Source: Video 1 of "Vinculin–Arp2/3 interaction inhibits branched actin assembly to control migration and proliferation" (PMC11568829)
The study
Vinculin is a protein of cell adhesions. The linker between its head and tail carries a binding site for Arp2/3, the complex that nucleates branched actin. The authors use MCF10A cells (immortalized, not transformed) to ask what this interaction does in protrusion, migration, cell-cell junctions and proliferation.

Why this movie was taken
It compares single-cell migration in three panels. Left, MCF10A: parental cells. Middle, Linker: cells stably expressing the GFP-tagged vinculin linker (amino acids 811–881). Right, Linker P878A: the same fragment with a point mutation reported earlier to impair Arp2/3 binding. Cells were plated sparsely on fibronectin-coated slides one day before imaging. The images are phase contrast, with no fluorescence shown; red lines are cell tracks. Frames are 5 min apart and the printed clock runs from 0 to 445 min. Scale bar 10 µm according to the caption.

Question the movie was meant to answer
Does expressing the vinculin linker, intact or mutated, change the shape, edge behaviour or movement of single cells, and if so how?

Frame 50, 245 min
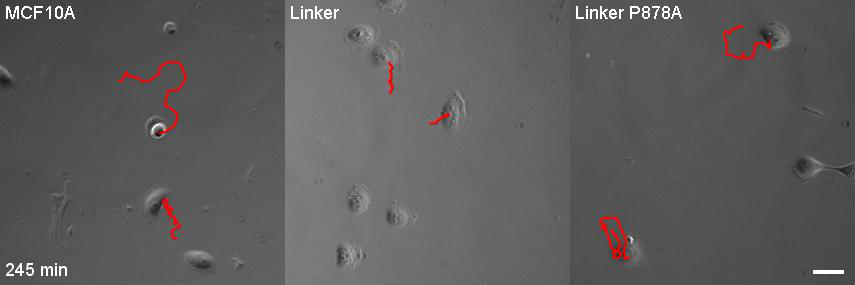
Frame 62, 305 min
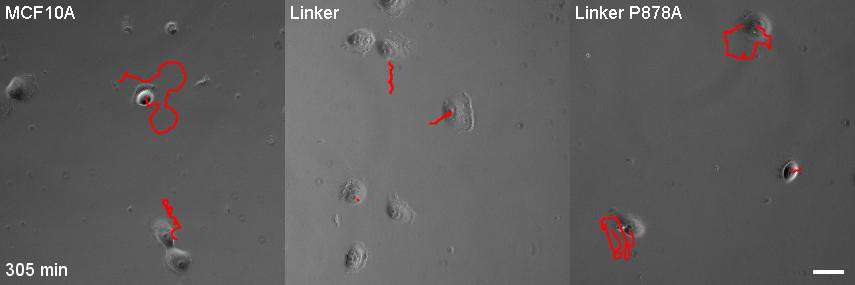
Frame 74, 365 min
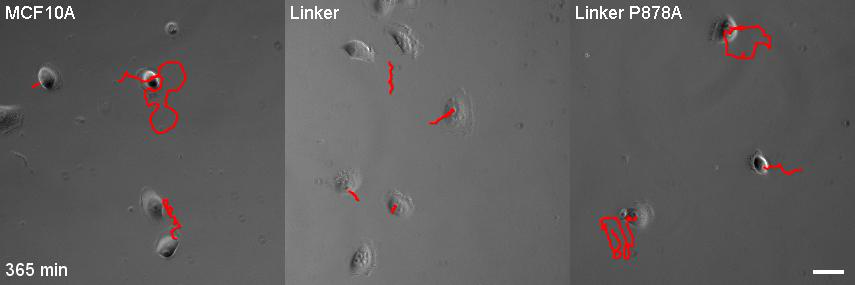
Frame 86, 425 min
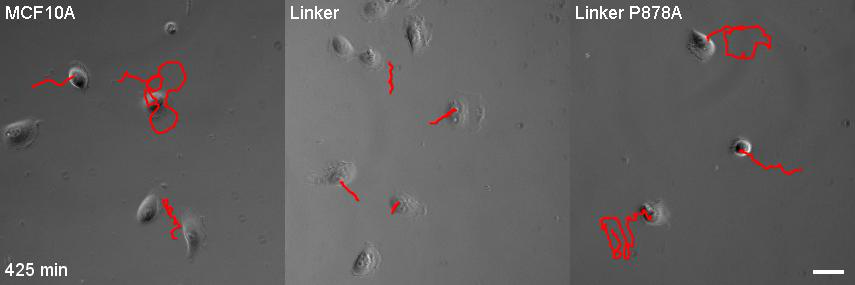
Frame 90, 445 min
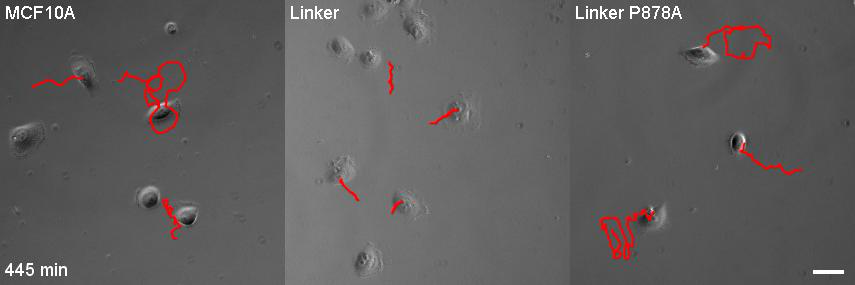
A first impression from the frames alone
Cells released from a tether start straight runs away from it, in all three populations. Seen: while bridged (about 185-285 min) the P878A daughter carries its ruffled margin opposite the bridge. After release by 290 min it becomes compact and moves mostly one way, away from its sister, to 445 min. The parental cell loses its trailing strand by 350 min, draws in, and then runs more than a body length in one direction. One linker daughter also creeps one way, away from its sister, after the thread is lost. These late tracks are among the straightest in their panels, while older parental and P878A tracks loop or reverse. Known: tension on one side of a cell can bias protrusion to the opposite side. Inference: hours of tethering may set a front-rear axis that outlasts the tether, giving a mechanical polarity memory independent of the linker. It would also confound persistence comparisons, because cells first tracked just after release are pre-polarised.

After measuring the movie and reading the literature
Freed cells depart, but not always straight
Seven of eight cells freshly separated from a sister or neighbour started away from it, but of the six followed for 90 minutes or more only three ran straighter than most comparison tracks, so a lasting sense of direction left by the tether is not shown.

When two cells part, does the strand that joined them leave a lasting direction behind? The deciding tests, timed bridge cutting with a polarity reporter and many release-aligned tracks, cannot be run on these movies. What follows is a count of eight releases, six of them followed for at least 90 minutes.

The events are real. The P878A daughter is bridged for about three hours and free by frame 59. The parental cell loses its strand between frames 70 and 71. The linker daughters part vaguely, with a thread on and off until about frame 57. Across Videos 1 and 3, seven of eight released cells start away from the partner, one weakly, and four of six are still broadly away at 90 minutes.

Straightness is where the generalisation fails. Three of six are straighter than most or all windows of same-panel cells never seen tethered: the parental runner (0.92, above all), the linker left daughter (0.91, matched by 7% of equal-time windows of one control) and the P878A daughter (0.82, matched by 14-18% of windows of one control). These count in favour of the first reader, but they are the cells it selected. The linker left daughter's own sister scores 0.54 and at first moves toward her or sideways. In Video 3 a freed parental daughter sets off away, then returns within 90 minutes (0.16, below every control), and another is no straighter than its controls. That first cell's stretched bridge was seen for only about half an hour, so it does not refute memory after hours of tethering; only one clearly timed case, the P878A cell, bears on that, and its heading drifts from about 1-10 to 65 degrees.

The initial departure needs no memory. A cell draws out and breaks a strand only if already leaving, and the P878A daughter crept about 17 pixels away while still bridged. In one Video 3 pair the ruffle appears to flip away from the neighbour before the long strand forms, the order reported for neural-crest contact inhibition. That is one pair read by eye, and my texture measure did not show the flip. Newly divided cells are more persistent in RPE1 cells and mouse dermis, the nearest known result.

The source paper, in the passages and figures opened (Figs 1, 3, S2), does not align tracks to release. Figs S1 and S5 remain unopened. Displayed tracks start soon after release, so a confound is conceivable but unmeasured.

Verdict: departure at separation is seen and ordinary; straight running holds for three of six cells; its cause is untested and a tether memory is unsupported.

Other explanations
1. Mechanical polarity memory from tethering: about 10%. For: the three straight Video 1 runs; speed-up after release in P878A. Against: A reversed within 90 min; the linker sisters shared a tether yet scored 0.91 and 0.54; C no straighter than controls; the bridged P878A ruffle wandered. Untested for long tethers beyond the single P878A cell and the uncertain linker pair. No case separates tension from pre-existing motion.
2. Early-G1 motility without any tether effect: about 15% as the main cause. For: known in RPE1 cells and mouse dermis. Against: A and the linker right daughter, both newly divided, were not straight; the parental runner's division was not seen.
3. Choice of cells alone (straightest segments picked, short late tracks set against long tracks): about 8% as the whole account, likely a contributor. For: 14-18% of P_top and 7% of equal-time lnk_lowleft windows are as straight; never-tethered KO and KI cells reach 0.96-0.98 in Video 3, in other genotypes. Against: parental run exceeds all its controls.
4. Drift or tracking artefact: about 2%; not measurable by specks in two Video 1 panels, but cells move in different directions.

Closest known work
Nearest: PMC10553821 (opened, passages). Newly divided mouse dermal mesenchymal cells separate fast and then migrate rapidly and persistently for about 180 min, aligned with tissue tension; no raised persistence detected in chicken. Same: sisters disperse after division. Differs: embryonic mesenchyme, tissue tension rather than a bridge, and the authors say it is not a continuation of cytokinesis.
PMC7290758 (opened): RPE1 cells with the compact Golgi typical of recent mitosis are faster and more persistent. No tether direction.
PMC4552721 (opened): in neural crest contact inhibition, protrusions opposite the contact precede and drive junction breakdown; E-cadherin suppresses it. Same order as read by eye in Video 3 cell E; an epithelial line would be expected to show it less.
PMC5702049 (opened): asymmetric basal tethering contributes to daughter separation in gut organoids.
PMC2913244 (abstract only): cell contact promotes protrusion and Rac1 at the free edge.
Left as new: only the untested idea that a bridge in MCF10A cells leaves a direction that outlasts it. I found no paper on this in five or so related searches, which is weak evidence of absence.

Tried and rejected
Red-pixel track heads gave inflated paths and lost cells; replaced by body tracking. The par_low1 track swapped identity after its cell met a neighbour; only frames 1-31 used. The texture ratio for ruffle side in Video 3 cell E showed no flip: a failed check of a visual claim, not support for it. Background specks failed to match in two Video 1 panels. Video 3's lower sister B was not measured: it stayed joined to others and then left the frame; by eye it moved up-right and then left. The KI edge pair never clearly released in view; the second linker division had not clearly separated by the end. Overlapping windows from one cell are not independent, so fractions are descriptive, not p values.

